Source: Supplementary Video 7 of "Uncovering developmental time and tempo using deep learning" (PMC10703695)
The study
The authors film many fish embryos and use a neural network (Twin Network), trained on images of normally developing embryos, to score how alike two embryo images are. They use the scores to study embryo age, developmental tempo and departures from normal development.

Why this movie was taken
It belongs to a set comparing untreated zebrafish embryos with embryos in which one signalling pathway is altered; here BMP signalling is blocked with a small-molecule inhibitor. Middle: a representative untreated embryo (group of 44). Right: one BMP-inhibited embryo, labelled -BMP (group of 44). Images are greyscale, with no fluorescent marker described. Left: mean cosine similarity to the untreated group against acquisition time in minutes (1 = most alike; shading, s.d.). The plot summarises groups, not only the two embryos shown; a moving red line marks the current time. Imaging ran from 2.0 to 26.0 h postfertilization, one timepoint every 2 min. Scale bars 500 µm.

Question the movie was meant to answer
How does the appearance of a BMP-inhibited embryo compare with that of an untreated embryo over the first day, and if they differ, when and in what way?

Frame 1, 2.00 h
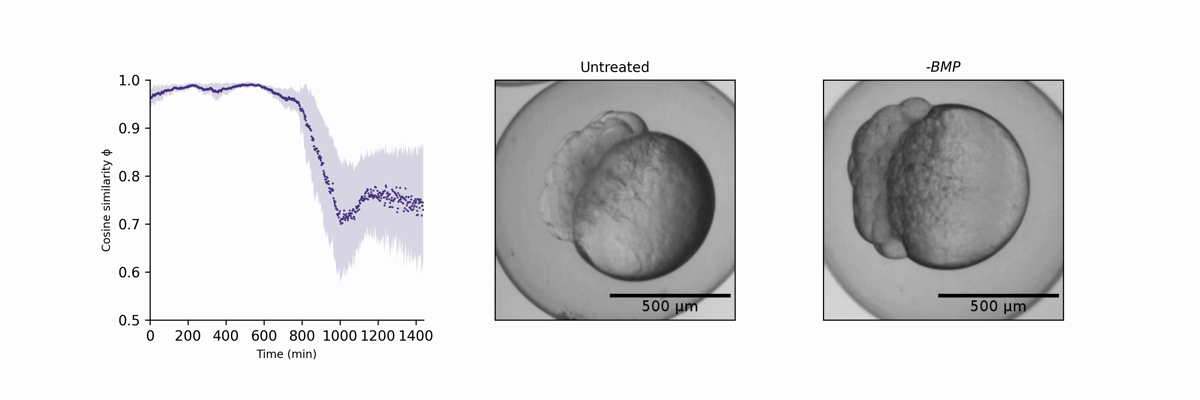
Both embryos are cleaving: large blastomeres sit as a mound on one undivided yolk cell inside the clear chorion. The cells still bulge individually from the mound's edge, which fits a few dozen cells at about 2 h. At this age zebrafish blastomeres divide rapidly and nearly synchronously on maternal RNA and protein, with little growth between divisions and very little transcription of their own genome until about 3 h.

The experiment probes dorsoventral patterning. From blastula stages onward, BMP ligands signal through receptors and Smad1/5 most strongly on the ventral side, while Chordin and other antagonists from the dorsal organizer keep the opposite side low. High BMP specifies ventral fates, including blood, epidermis and much of the tail, and also steers cell convergence during gastrulation. Blocking it should therefore dorsalize the embryo, expanding neural and somitic tissue at the expense of ventral tissue.

The inhibited embryo has an ordinary cleavage-stage cell mound and intact yolk, as expected if zygotic BMP signalling is not yet needed. The two embryos lie at different angles, so their differing outlines say little about treatment. The group similarity, plotted for the whole recording, starts near 0.96, so the groups begin nearly alike.

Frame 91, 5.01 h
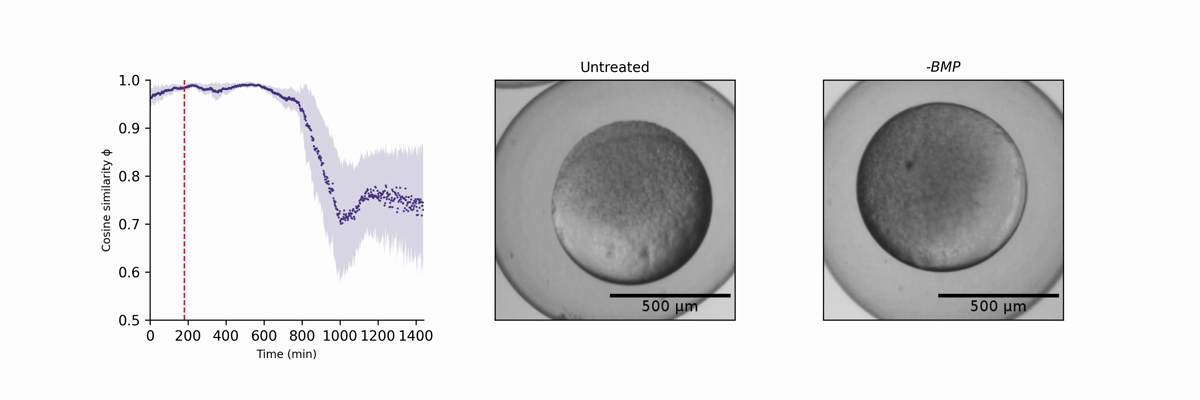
Both embryos move from cleavage into epiboly, the spreading of the blastoderm over the yolk. Until about 3.5 h, the blastomeres keep dividing without growth, so the lumpy mound becomes a smooth cap of cells too small to pick out. Shape then changes faster: between about 4 and 5 h the cap thins and extends over the yolk, and the notch between them disappears, leaving each embryo nearly spherical. By 5 h the inhibited embryo's cells cover far more of the face we see than the roughly 40% epiboly usual at this age, so it is probably also turning slowly, bringing its cap toward us.

In zebrafish, the yolk pushes up as a dome while deep cells intercalate radially, the tissue softens and the surface layer expands; yolk microtubules help pull the margin onward. Zygotic transcription, which begins around 3 h, is needed for this step.

The inhibited embryo completes the same rounding, and group similarity rises to about 0.98. BMP patterning should now be starting, so signalling may already differ, but early epiboly evidently does not need it. The embryos' different and changing tilts prevent a fair comparison of how far each margin has advanced.

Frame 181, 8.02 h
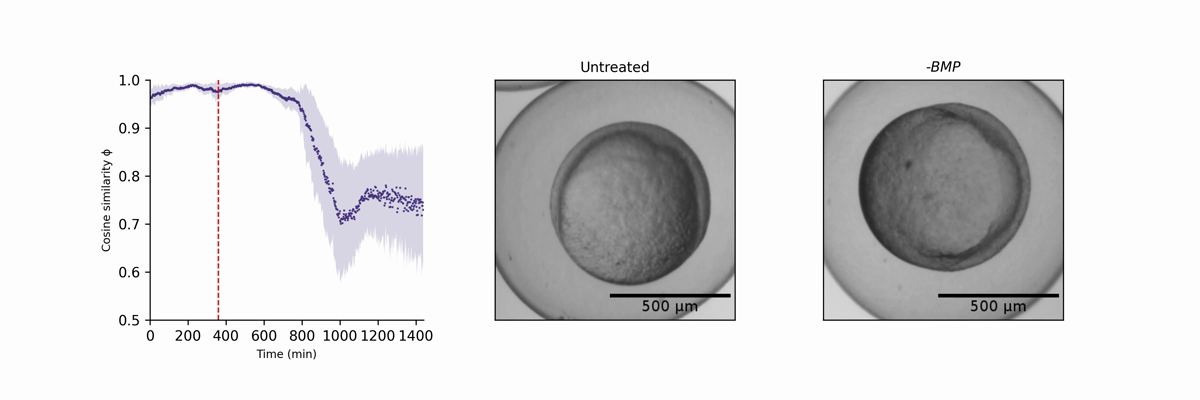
Both embryos enter gastrulation. By about 6 h cells cover the whole face we see, probably because the animal side has turned toward us, since the vegetal yolk is normally still bare at this age. A thickened rim, probably the germ ring, then appears at about 6.2 h in the untreated embryo and 6.5 h in the inhibited one, and is distinct in both by 7 h. At the margin, Nodal-induced mesendoderm cells normally turn inward and move beneath the epiblast while epiboly continues. The doubled layer scatters more light, which probably explains the dark rim; its irregular inner edge is then the front of internalized cells moving toward the animal pole.

The inhibited embryo makes this ring almost in step with the untreated one, so internalization evidently does not depend on BMP. By 8 h the rim is uneven in both, broader and darker on one side. Dorsal convergence could produce this, but so could tilt, and without a dorsal marker I cannot tell.

Group similarity dips slightly to about 0.975 around now. That may reflect small differences in gastrulation timing or orientation rather than lasting dorsalization: the altered fates are probably being set, but do not yet clearly show in shape.

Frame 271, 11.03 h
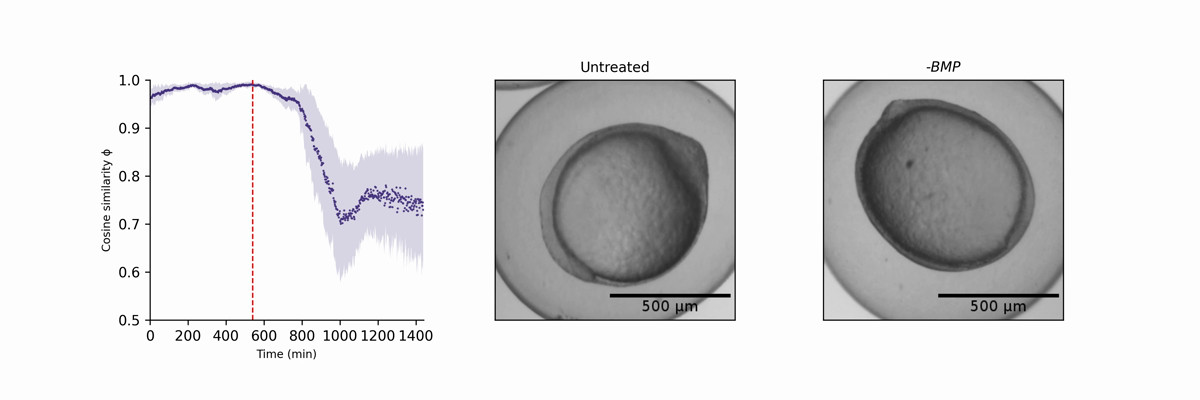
Both embryos finish epiboly and pass from gastrulation to axis formation. In the inhibited embryo, the smooth yolk region without a cell rim shrinks between about 9 and 10.5 h as the blastoderm margin closes over it. A swelling then rises where the margin closed, probably the tailbud. The untreated embryo also grows a prominent swelling by 10.5 h, but I cannot tell head from tail there.

After 10.5 h the inhibited embryo becomes clearly oval, its length rising from almost equal to its width to about 1.2 times by 11 h, while the untreated yolk stays rounder. Known dorsalized mutants do the same: bmp7a mutants are ovoid at 11 h (PMC8964609). Without BMP, lateral and ventral cells converge abnormally and expanded somitic mesoderm later encircles the yolk. That is the likely cause here, though viewing angle could contribute.

Group similarity nevertheless peaks near 0.99, so this early elongation does not lower the average score. Epiboly itself evidently proceeds without normal BMP signalling.

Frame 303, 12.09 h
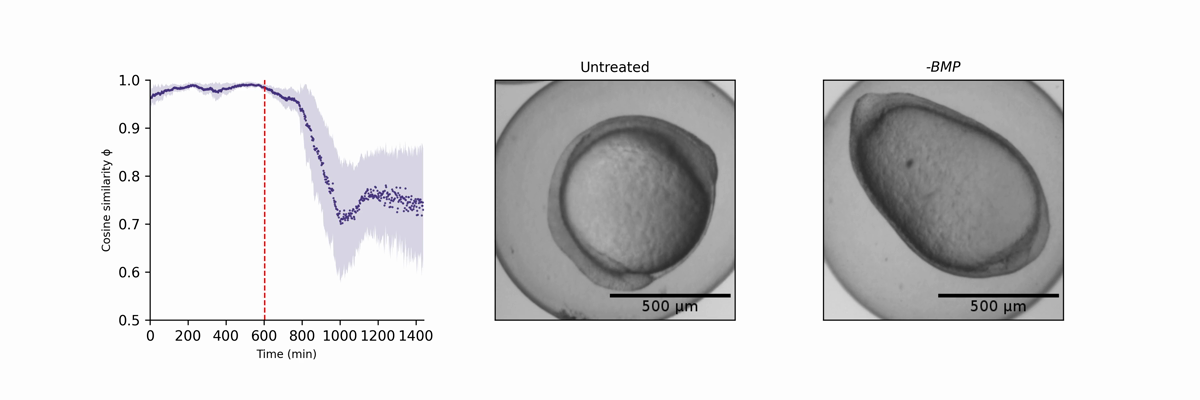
The inhibited embryo is now changing shape strongly along one axis. Over this hour it stretches steadily from an oval to a long ellipsoid, from about 1.2 to 1.7 times as long as wide; its flanks flatten and the yolk elongates with it. The probable tailbud swelling stays at one end and enlarges, while tissue thickens at the opposite end, probably the head. Because the body narrows by about a tenth as it lengthens, with the same structures at its two ends throughout, a change in viewing angle, left open at 11 h, is now an unlikely explanation.

In zebrafish, high ventral BMP limits extension and helps confine oriented cell intercalation to the dorsal side (PMC10911127), so when BMP is low everywhere, more cells probably extend along the axis without converging dorsally. Expanded somitic tissue then probably belts the yolk and squeezes it longer, although no somite boundaries can be made out here.

The untreated yolk stays round while a second swelling grows from its margin, so its axis curves around the yolk. Group similarity is only just leaving its peak, near 0.985, so the average score barely registers this difference yet.

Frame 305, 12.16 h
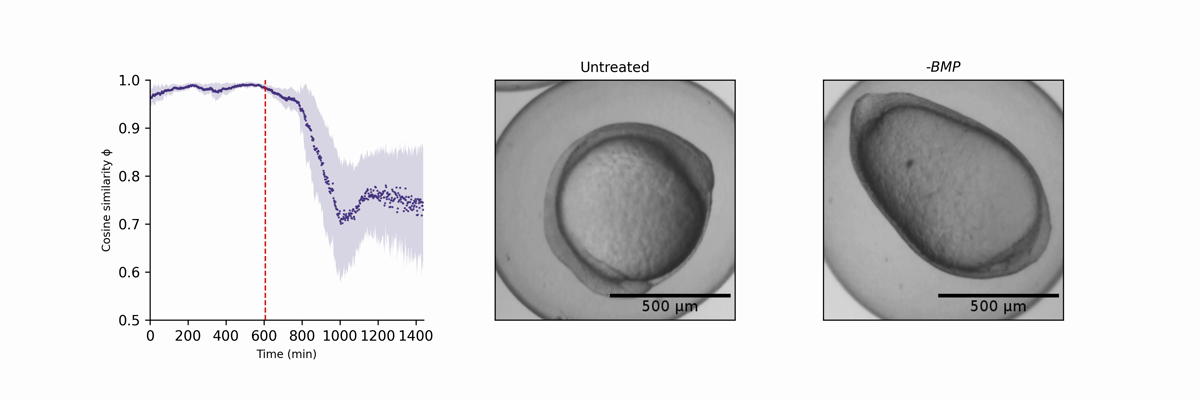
Neither embryo visibly changes shape over these four minutes. The whole untreated egg, chorion included, shifts slightly, but the embryo's outline stays the same, so this is movement of the egg rather than morphogenesis. The inhibited embryo keeps its long ellipsoid and both end swellings. Its stretching therefore proceeds gradually, as expected if many cells slowly rearrange, and not as an abrupt contraction. In zebrafish at standard temperature even one somite takes about half an hour to form, so little new shape is expected here.

The untreated embryo does show what normal patterning has achieved: thick axial tissue runs around one side of the yolk between the two swellings, while the opposite side has only a thin covering. That fits dorsal convergence concentrating cells in the axis, probably guided by the BMP gradient that the inhibited embryo lacks. Group similarity stays near 0.98.

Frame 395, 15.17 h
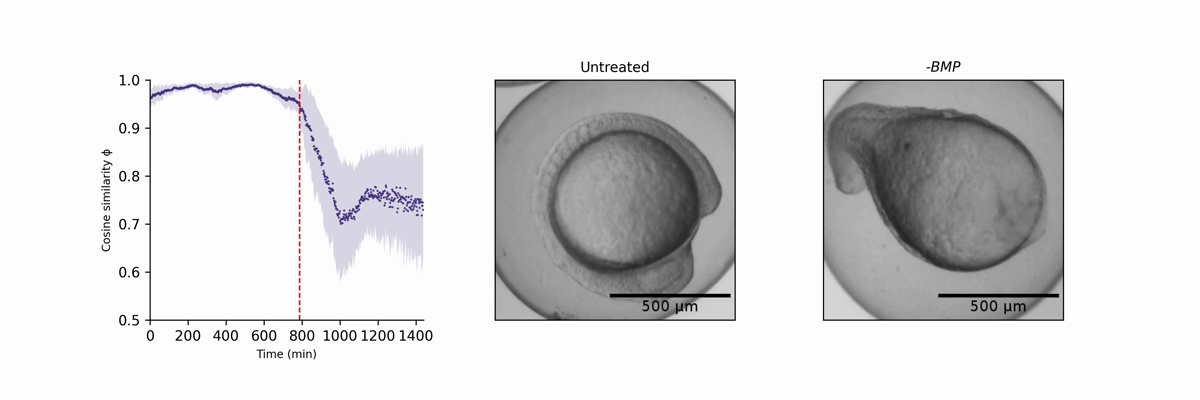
The inhibited embryo finishes lengthening and begins to form a distorted tail. It stretches on until about 12.7 h, to at least 1.8 times its width, and keeps that length until about 14 h. Meanwhile the tailbud end narrows, and from about 14 h it pushes off the yolk as a stubby, tightly curled outgrowth. The yolk bulges toward the opposite end and becomes first pear-shaped, then rounder. Expanded somitic tissue is probably constricting the posterior yolk and driving its contents forward: in bmp7a mutants all somites reach round to the ventral side at 13–15 h (PMC8964609). No somite belts are resolved here, and some rotation could exaggerate the rounding. The curl suggests that dorsal tissues extend without a balanced ventral tail, a known consequence of low BMP.

The untreated embryo segments normally: somite boundaries become visible along its back from about 12.5 h and its tailbud begins to lift from the yolk by 15 h. The opposite swelling enlarges and by about 14.6 h shows an oval outline, probably the optic vesicle. This settles the head–tail question from 11 h.

Group similarity falls to about 0.95, at the edge of its steep decline, so the average score turns down sharply only after this embryo's defect is obvious.

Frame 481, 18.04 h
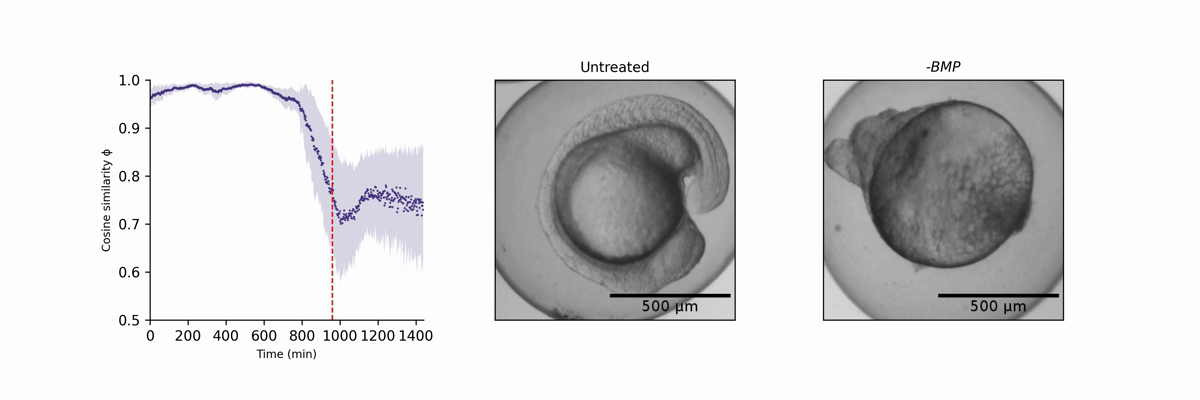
The inhibited embryo's body plan is now failing, while the untreated embryo extends its trunk and tail. By about 16 h the inhibited yolk has rounded into a near sphere, and the tissue along its flank draws back into a crumpled mass beside the small, coiled tail. The tail and the probable head end stay on opposite sides of the outline while the body shortens, so a tilt toward us is unlikely. The dorsal tissue has either slipped off the yolk, or squeezed the last yolk forward out of the tail end as suggested at 15 h; both would leave a rounded yolk beside a bunched tail, and the movie cannot separate them.

From about 17 h, the end opposite the tail turns dark, granular and ragged, and by 18 h the opacity spreads. This suggests dying tissue; severely dorsalized mutants often rupture at mid-somite stages, though no yolk burst is visible here.

The untreated tail lifts free with clear somites, and its yolk narrows beneath, probably beginning the yolk extension. Group similarity plunges to about 0.77, with a wide spread suggesting variable severity.

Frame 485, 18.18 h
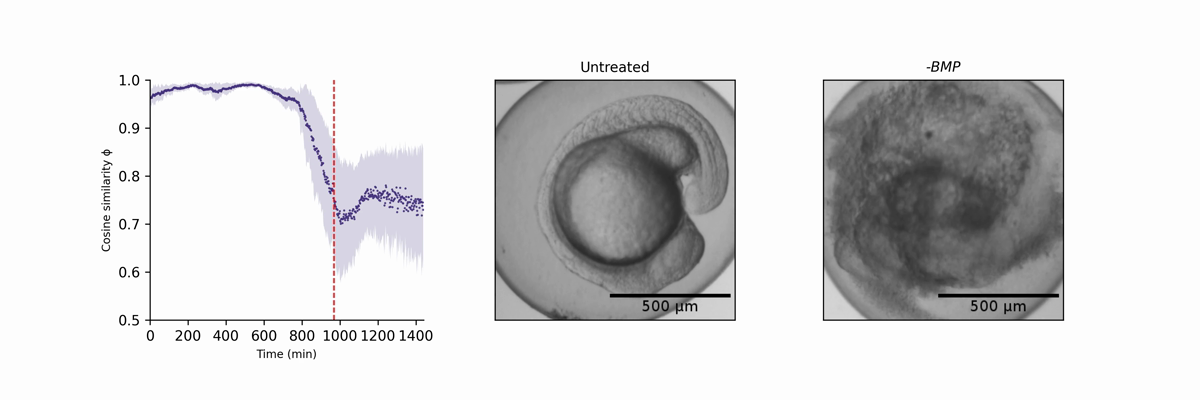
The inhibited embryo bursts. At 18.04 h its yolk is still a taut, sharp-edged sphere. Within about four minutes granular yolk spills out on one side, the remaining sphere shrinks, and the tail mass swings round it. Within another four minutes a cloud of yolk and probably cell debris spreads through the chorion, and the body loses its outline. The yolk is one giant cell, so a single tear in its membrane can release its contents quickly, far faster than cells rearrange.

Severely dorsalized mutants are known to rupture around these stages: in bmp7a mutants the somites fuse ventrally and the yolk cell ruptures at about 16 h (PMC8964609). The tautness and sudden outflow suggest pressure persisted, which favours squeezing over the slipping I allowed at 18 h, although weakened dying tissue could also have given way.

The untreated embryo barely changes in these minutes. Group similarity keeps falling gradually, to about 0.76, so this abrupt failure is probably not synchronous across the group.

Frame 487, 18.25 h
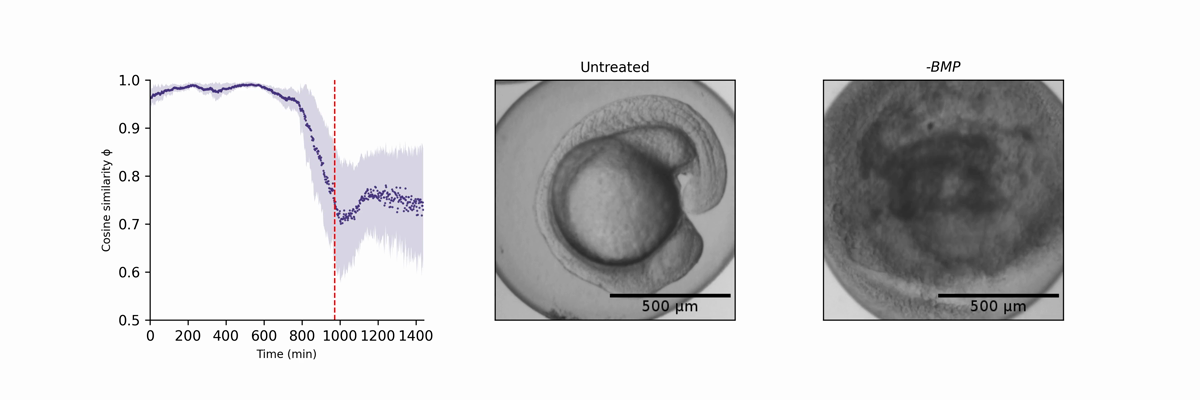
The burst embryo's yolk and loosened cells spread through the fluid inside the chorion. Four minutes ago the coarse, granular cloud had a sharp front, with clear fluid along one flank; now a finer, more even haze fills most of that space, leaving only a thin clear crescent. The chorion's outline stays intact and appears to hold the spill in. Yolk platelets and lipid are probably mixing by outflow and slow flow in the fluid, since diffusion alone would carry such large particles only a short way in this time.

A dense, curved mass persists in the middle, probably the remaining axial tissue, which holds together better than the yolk cell, whose contents had only one membrane around them.

The untreated embryo does not visibly change, and group similarity stays near 0.76.

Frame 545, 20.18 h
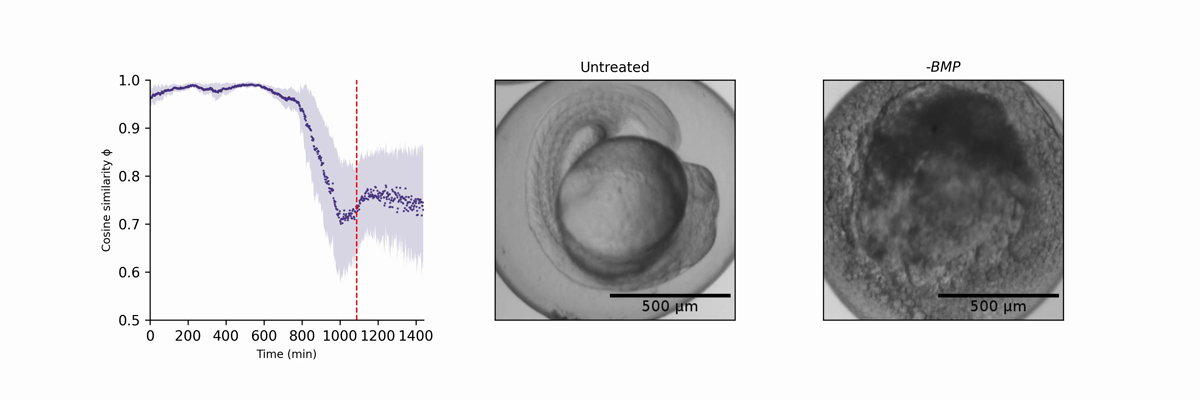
The burst embryo has stopped developing, and its remains settle inside the chorion. Most movement ends within the first hour: by 18.6 h the fine haze gives way to rounded granules around the periphery, probably loosened cells and yolk globules, and the dense curved mass shifts to one side. By 19.2 h that mass is a ragged dark heap, and little changes afterwards. This looks like passive sedimentation and clumping of dead material. Losing the curved form weakens my 18.25 h view that the axial tissue was holding together.

The untreated embryo keeps adding form: by about 19 h its yolk has a distinct finger-like extension beneath the trunk somites. It then turns abruptly between about 19.5 and 19.6 h, bringing yolk, trunk and head into a new view, and shifts in smaller steps until 20.2 h. The tail blurs at 19.8 h, and trunk and tail blur at 20.2 h, so parts of the body probably bend out of the focal plane. Zebrafish motor neurons begin driving spontaneous trunk contractions at about 17 h, most often near 19 h (PMC10293418), which probably cause these turns, though images minutes apart cannot follow single twitches.

Group similarity bottoms near 0.71 around 19 h, then edges up to about 0.73; since this embryo plainly does not recover, the rise need not mean rescue.

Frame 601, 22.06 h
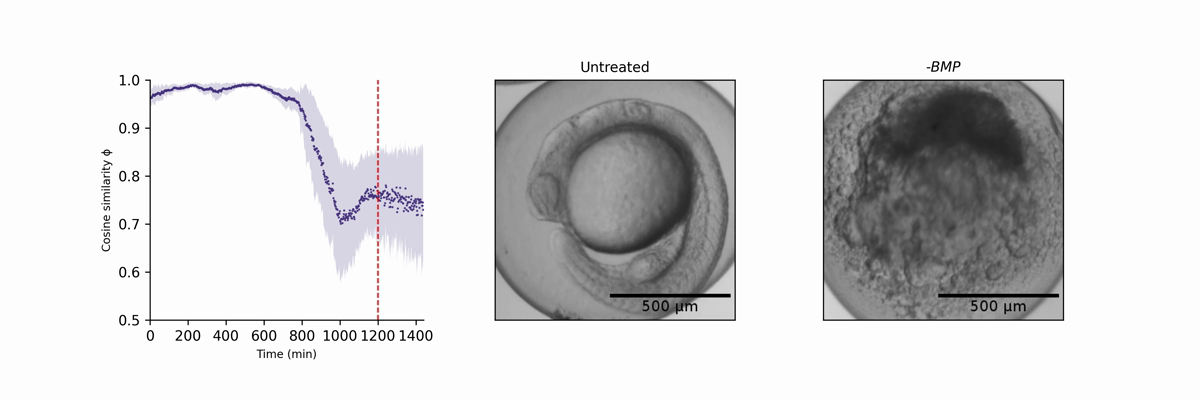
The untreated embryo now moves itself, turning again and again inside its chorion while its body keeps forming. From about 20.4 h its head points a different way in nearly every view a few minutes apart, so this is repeated fast swinging and not a slow drift. The same flank keeps facing us, so it is mostly wheeling round its chorion. The tail also changes posture: it is an open curve at 21.39 h, and at 21.45 h it is doubled sharply back across its own base, which strengthens the case for muscle contraction over passive drift. In zebrafish of this age, electrically coupled spinal neurons drive such spontaneous coiling without brain input.

The eye cup with its lens, chevron-shaped somites and the yolk extension are clear, and by 22 h a small ringed structure behind the head is probably the otic vesicle.

The burst embryo's heap stays dark and compacts slightly as surrounding haze clears, fitting passive settling. Group similarity levels off near 0.76 with a wide spread, perhaps because some inhibited embryos remain intact, but this movie cannot show that.

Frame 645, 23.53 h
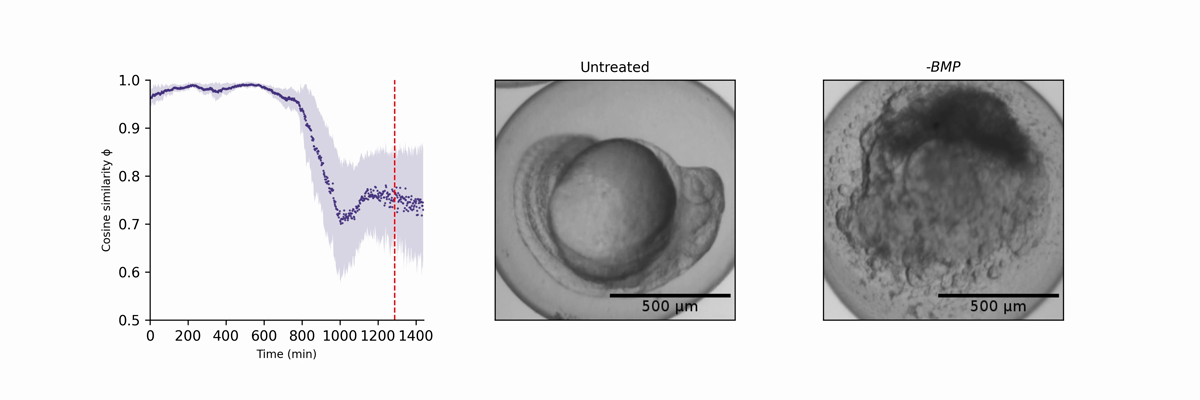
The untreated embryo's motor system now turns its body often, and one swing is caught as it happens: at 22.12 h head, trunk and tail smear into streaks around a nearly sharp yolk, so the body is moving far within a single exposure. Muscle contraction can produce such speed; slow drift cannot. The head then lies in a different place in most views four minutes apart, with short pauses such as 22.19–22.25 h and 22.59–22.66 h. The same flank mostly faces us, as before, but the tail is sharp and extended at 22.59 and 23.26 h, doubled beneath the trunk at 22.79 h and out of view at 23.53 h. An embryo lying on its side would bend its tail toward or away from us when coiling sideways, so alternating left and right muscle contractions probably explain this, perhaps with some roll.

Between turns, the tail stands clear of the yolk, with the yolk extension beneath the trunk somites and constrictions separating brain regions.

The burst embryo's heap draws in slightly while the fluid around it clears, still passive settling. Group similarity stays near 0.75, with more scatter between timepoints than before, probably partly because moving untreated embryos present ever-changing views.

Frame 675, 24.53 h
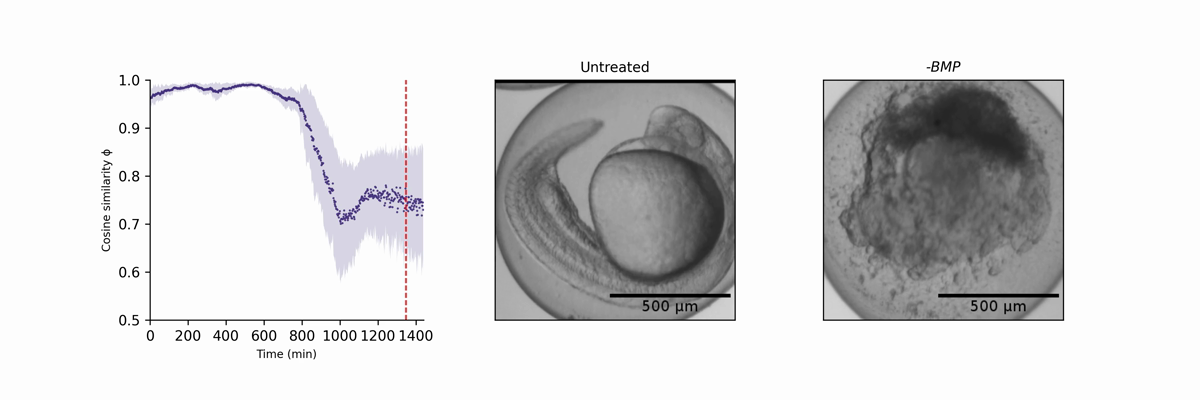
The untreated embryo's trunk and tail muscles keep bending and turning it, and another coil is caught in the act. At 24.33 h the tail folds sharply back across itself, whereas at 24.19 and 24.53 h it is an open curve. A fold that overlaps along our line of sight is what a sideways contraction should give in an embryo lying on its flank, so this strengthens the 23.53 h interpretation. The head-to-tail order around the yolk keeps the same sense while the head changes sides, so the body again mostly wheels without turning over.

The tapered tail, chevron somites and yolk extension fit about one day of development. A thin-walled clear space between head and yolk is probably the pericardial region, though no heartbeat could be followed at two-minute intervals.

The burst embryo's heap only compacts slightly. Group similarity stays near 0.75 and scattered, showing no average recovery.

